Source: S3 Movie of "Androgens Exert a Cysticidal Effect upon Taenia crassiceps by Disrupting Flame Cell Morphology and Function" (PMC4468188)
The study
The authors expose cysticerci (larval stage) of the tapeworm Taenia crassiceps, ORF strain, grown in mice, to testosterone or dihydrotestosterone (DHT) in culture. They examine the parasites, their cytoskeletal proteins (actin, tubulin, myosin) and their flame cells, the ciliated cells of the excretory system.

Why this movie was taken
It is the DHT member of a set of three; the others show control and testosterone-treated parasites. Live cysticerci were kept one or two days in vitro, punctured to drain the vesicular fluid, and the inner side of the bladder wall was spread on a slide and viewed at room temperature by Nomarsky DIC, 60x objective. The single greyscale panel is unlabelled; there is no fluorescent marker. The DHT dose for filming is not stated. Methods give 3.2 s per frame and 34 frames, but this file has 300 frames, so real timing is uncertain. No clock or scale bar is visible in the two frames seen.

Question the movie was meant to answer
What are the shape and motion of a flame cell in a DHT-treated parasite?

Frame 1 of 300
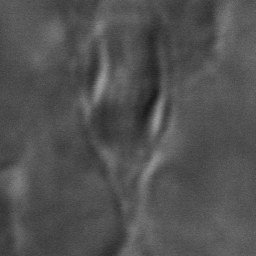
This is a flame cell, the blind-ended terminal unit of the tapeworm's protonephridial (excretory) system, lying in the bladder wall. In flatworms generally, such a cell bears a tuft of closely packed cilia, with dynein-driven 9+2 axonemes of tubulin (reported for this species in PMC6420996), that beats inside a barrel. The barrel wall is formed where the terminal cell interdigitates with the first duct cell. The beat drives fluid toward the duct and is thought to draw more in through slits in that wall, serving fluid balance and waste removal.

Here the barrel is intact in outline: a thin outer wall encloses a wide chamber, then converges like a funnel into a narrow tube, probably the start of the duct. The cell body and ciliary roots are therefore probably at the opposite, broader end. The tuft probably occupies much of the chamber. The refractile streaks just inside the wall are then boundaries between tuft, fluid and wall, on one side the tuft's own margin and on the other a fluid gap beside it. Individual cilia are not resolved, either because they are beating or because they are out of focus or poorly organised.

The experiment asks whether DHT, which could act on the parasite's cytoskeleton, alters this cell's shape and beat. One frame cannot show whether the tuft is moving, and without the control I cannot call the chamber swollen or its contents disordered.

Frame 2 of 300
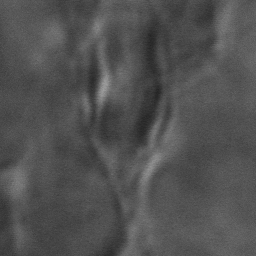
The ciliary tuft is probably alive and beating. The bright streaks lining the chamber change shape and position between these frames, while the outer barrel outline, the funnel and the surrounding tissue stay almost still. Whole-specimen drift would have carried all of these together, so the motion belongs to the cell's interior.

On one side the streak is probably the tuft's own edge: its bend shifts inward and toward the duct, opening a fluid gap from the outer wall. On the other, the streak probably marks a gap between tuft and wall, and it narrows, fades and shifts ductward as the tuft moves back toward that wall. Both changes then fit one bundle moving the same way, with dynein-driven bends travelling from base to tip and pushing fluid into the duct. However, two frames with uncertain timing cannot establish wave direction or beat frequency, and passive flexing of an inner wall remains possible.

The tuft may fill much of the chamber. DHT has apparently not abolished movement in this cell, but whether the beat is normal needs the control.

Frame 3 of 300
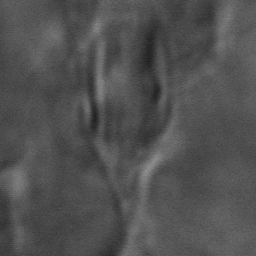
The ciliary tuft has changed its bend again, so an active beat is now more likely than a one-off flexing of the inner wall. The tuft edge that bowed inward has nearly straightened, while its darkest gap from the barrel wall has moved closer to the funnel. This fits a bend travelling from ciliary base to tip, produced by dynein sliding the axonemal microtubules.

On the opposite side the gap near the funnel has closed, because the tuft now lies against that wall nearer the duct. A new, thin gap is starting there at mid-barrel, where the tuft is already moving away. The two sides thus describe one bundle: nearer the duct it has swung sideways as a whole, while the next bend begins behind. Unequal focus could also contribute.

The outer barrel and duct barely move, apart from slight flexing where they meet, perhaps from passive loading by the beat. If frames are really seconds apart, many beats could pass between them, so apparent wave direction could be false. Repeated movement shows working motors under DHT, not normal fluid transport.

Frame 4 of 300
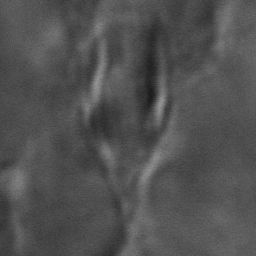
The ciliary tuft has now swung back the other way, which strengthens the case for a coherent bundle beating from side to side. At mid-barrel the edge that had straightened slants outward until it meets its wall, closing the gap there. On the opposite side the tuft pulls away from the wall, so the thin gap seen in the last frame widens, lengthens and reaches closer to the duct. One side closes as the other opens, which passive flexing of two separate walls would not readily produce.

Near the funnel the tuft has not yet followed: the first edge seems to reappear there, still displaced inward. The bundle is therefore bent along its length, as expected if dynein-driven bends travel from base to tip, though sparse sampling could still create a false direction.

The barrel's base and duct hardly move, suggesting that the tuft remains anchored and that its motors can still produce bends in both directions under DHT.

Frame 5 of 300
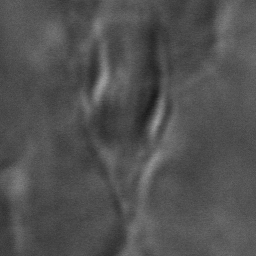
The ciliary tuft has almost returned to its shape in frame 1, the first sign of a repeating cycle. The gap on one side has moved ductward for a second interval, toward the funnel, as the tuft bends further from that wall. On the opposite side an inward bend with a gap behind it has reappeared at mid-barrel. Mid-barrel therefore leans toward one wall while the part nearer the duct leans toward the other, as expected of a wave along one bundle.

The barrel wall shows as a thin line outside the moving parts, supporting my reading that the motion lies within it. Each frame advances the tuft by roughly a quarter of a cycle, which gives a consistent apparent order but leaves aliasing possible. The repeat shows that the motors can run a full cycle under DHT; its rate and pumping effect remain unknown.

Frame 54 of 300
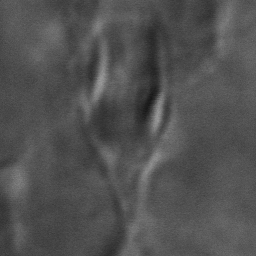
The ciliary tuft is sustaining a regular beat and has not stalled, weakened or become disordered. About every four frames it returns to nearly the same shape, so the repeating cycle I suspected earlier is now well supported, with about 14 apparent cycles so far. Within a cycle, the gap on one side opens at mid-barrel, moves ductward and closes near the funnel; the gap on the other side does the same about half a cycle later. The swing is about as wide as before, as expected if the axonemes bend together, probably powered by dynein using a continuing ATP supply.

The barrel has neither visibly widened nor collapsed, and the duct remains in place, so beating is not visibly changing the chamber's shape. At 3.2 s per frame this cycle would last about 12 s, far slower than typical cilia. Faint banding that steps regularly through the images, if it comes from mains power, would put frames about 0.07 to 0.13 s apart and the beat near 2 to 4 per second. DHT's effect on rate, and on fluid transport, remains unresolved without reliable timing and the control.

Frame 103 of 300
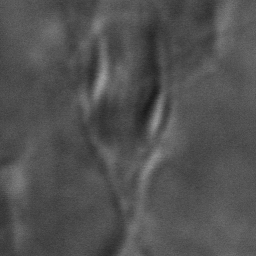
The ciliary tuft is still beating with the same rhythm and waveform, so many more cycles have brought no visible fatigue or loss of coordination. It again returns to nearly the same shape about every four frames. On one side, a gap between tuft and wall travels ductward, closes, then reopens at mid-barrel, while the opposite edge bends inward, straightens and slants back to its wall. Such repeatability suggests that the axonemes remain mechanically intact, with enough ATP for dynein to keep bending them together.

The bladder was drained before filming, so this beat evidently does not need normal vesicular pressure. The barrel and funnel keep their outline: fluid entering probably balances fluid leaving, or little is being moved, and no flow is visible to decide between these. Because DHT exposure preceded filming, any effect on the cytoskeleton may already be established, so a steady beat here does not rule out a difference from the control.

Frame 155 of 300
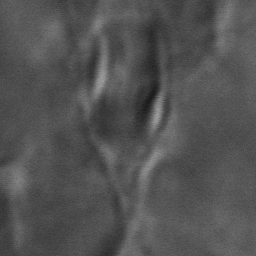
The ciliary tuft keeps its beat almost unchanged about halfway through the recording. It still returns to almost the same shape every four frames or so, with a similar swing and no visible change in the barrel or funnel. Dynein activity and ATP supply therefore appear to be holding up, probably along with the axonemes' elastic resistance to bending.

The tuft moves little near the broad end of the barrel and about three times as far at mid-barrel, which supports anchorage at the broad end and bends that grow as they travel ductward. At any one level from the base to mid-barrel, its two edges shift the same way at nearly the same moment, within about a twentieth of a cycle. The delay instead builds along the length, to roughly four-fifths of a cycle between base and funnel. The axonemes are therefore bending together as one bundle that carries most of a wavelength, with the gaps on its two sides opening in turn. Such coupling is probably hydrodynamic or through contact between the packed cilia. Rate and fluid output under DHT remain unresolved.

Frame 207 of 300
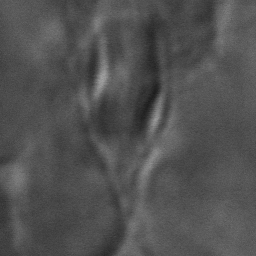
The ciliary tuft is still cycling with its earlier waveform, swing and edge-to-edge coordination, and the barrel and funnel are unchanged. Its dynein motors and ATP supply are therefore not visibly failing, although the cell was isolated and DHT-treated.

The beat looks like an undulation without a visible rest. On one side, a new gap between tuft and wall opens at mid-barrel about when the previous one closes near the funnel. Meanwhile the opposite edge bends inward, straightens with its gap moving ductward, and slants back to the wall. This resembles wave trains along flagella more than the separate power and recovery strokes of many surface cilia, and would probably push fluid more steadily in a narrow barrel.

The tuft is now clearly past its starting shape after four frames, because the apparent period has shortened slightly, from about 3.8 frames near the start to about 3.7. If beats are not being skipped between frames, the cell has quickened by some 3%, perhaps as the preparation warms or settles. Aliasing could still mislead about rate and direction, so DHT's effect on pumping remains open.

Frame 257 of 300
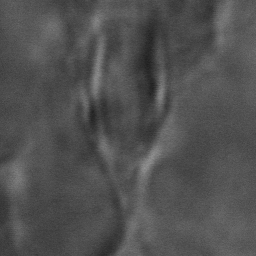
The ciliary tuft is still beating with the same waveform, and neither its swing nor the barrel and funnel show lasting change. The different pose from frame 207 is just another phase: only two frames earlier, the tuft had almost exactly the frame 207 shape, with one edge slanting to the wall and the opposite gap near the funnel. Since then that gap has closed and a new one has opened at mid-barrel, while the first edge has bent inward, begun to slant back toward its wall, and its own gap has moved ductward.

The tuft is again past its starting shape after four frames, by roughly a third of a frame's movement, so the apparent period is nearer 3.7 frames and still shortening very slowly. This regularity suggests steady dynein activity and ATP supply, with no pause or reversal in the cycles so far. DHT has therefore not visibly stopped or disorganised the axonemes in this one cell, but altered rate, shape or pumping compared with the control remains possible.

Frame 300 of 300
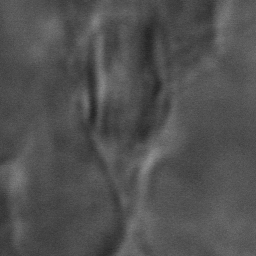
The flame cell ends the recording still beating as before, and the different pose from frame 257 is again only a change of phase. On one side the tuft has swung back against the wall, closing the old gap near the funnel, and the next gap is about to open at mid-barrel. The opposite edge has nearly straightened, with the gap behind it now closer to the duct. The tuft is again slightly past its shape four frames earlier; the apparent period is now close to 3.65 frames, about 4% shorter than at the start.

The side-to-side movement fades where the barrel narrows, and the duct beyond shows no comparable undulation. The ciliary tips therefore probably end near the funnel, and fluid would be pushed beyond it by pressure, though tips out of focus could look the same.

Under DHT, this cell retains an intact barrel outline and sustained, coordinated bending, which implies working axonemes, dynein and ATP supply. Its true beat rate, its pumping and any milder cytoskeletal effect need reliable timing and a matched control.

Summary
The flame cell is a pump at the blind end of an excretory duct. Its ciliary tuft, probably anchored at the broad end of the barrel, sends bends toward the funnel. In flatworms generally, dynein drives this beat, which pushes fluid into the duct and is thought to draw more in through slits in the barrel wall; planarian protonephridia do act as filters (PMC4510279).

By frames 2 to 5 the tuft was swinging from side to side as one bundle, opening a fluid gap first along one wall and then along the other. Frame 5 nearly repeated frame 1, and the waveform recurred through frames 54, 103, 155, 207, 257 and 300. About 80 apparent cycles passed without a pause or visible change of swing, while the apparent period shortened gradually from 3.8 to 3.65 frames. The barrel and duct kept their outline. Motors, axonemes and ATP supply evidently lasted the recording, but fluid movement was not visible.

At 3.2 s per frame, the recording would span 16 minutes and each cycle about 12 s. This is doubtful: an earlier paper on Taenia solium gives the same 3.2 s and 34 frames (PMC3055865), and faint image banding, if from mains power, suggests frames 0.07 to 0.13 s apart and 2 to 4 beats per second. The orderly sequence makes many skipped beats per frame unlikely, but rate and wave direction are not proven.

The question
This DHT-treated flame cell has a barrel narrowing through a funnel into a probable duct. Its tuft undulates regularly and coherently, with bends that appear to travel ductward and fade near the funnel. Frames 1 to 4 show one cycle in steps of about a quarter; frames 54, 207 and 300 show persistence.

The movie clearly answers what shape and motion this cell has, but only partly answers how it beats: true frequency and direction are uncertain, and individual cilia are unresolved. The study's control movie also shows a flame cell with a beating tuft, and its testosterone movie shows two, so beating itself does not distinguish the treatments. With one DHT cell, no stated dose and uncertain timing, differences in rate or strength cannot be judged.

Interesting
1. The tuft works as one bundle carrying most of a wavelength. At each level from base to mid-barrel its two edges move together, within about a twentieth of a cycle, while roughly four-fifths of a cycle of delay builds up from base to funnel. Gaps on the two sides could then carry pockets of fluid ductward in turn. The coordination is clear; the pumping role is a guess. Fast imaging with tracer beads would test it.

2. The rhythm stays regular, and apparently quickens by about 4%, after the bladder is drained. The flame cell may set its own beat, without normal vesicular pressure or continuing cues from the whole larva. Persistence is clear; autonomy is a guess, because surrounding tissue remains, and aliasing could turn a slight slowing into apparent quickening. Changing temperature, pressure, calcium or neurotransmitters during fast imaging would test it.

3. Undulation fades at the funnel, and the duct shows no comparable beat. The cilia probably end there, leaving pressure to move fluid onward. In some other parasitic flatworms the duct is smooth just beyond the ciliary tips, with further ciliary tufts downstream (PMC7472586). Confidence is moderate, as tips could be out of focus. Electron microscopy or tubulin staining would locate the tips, and tracer beads or dye would show whether this beat moves fluid.

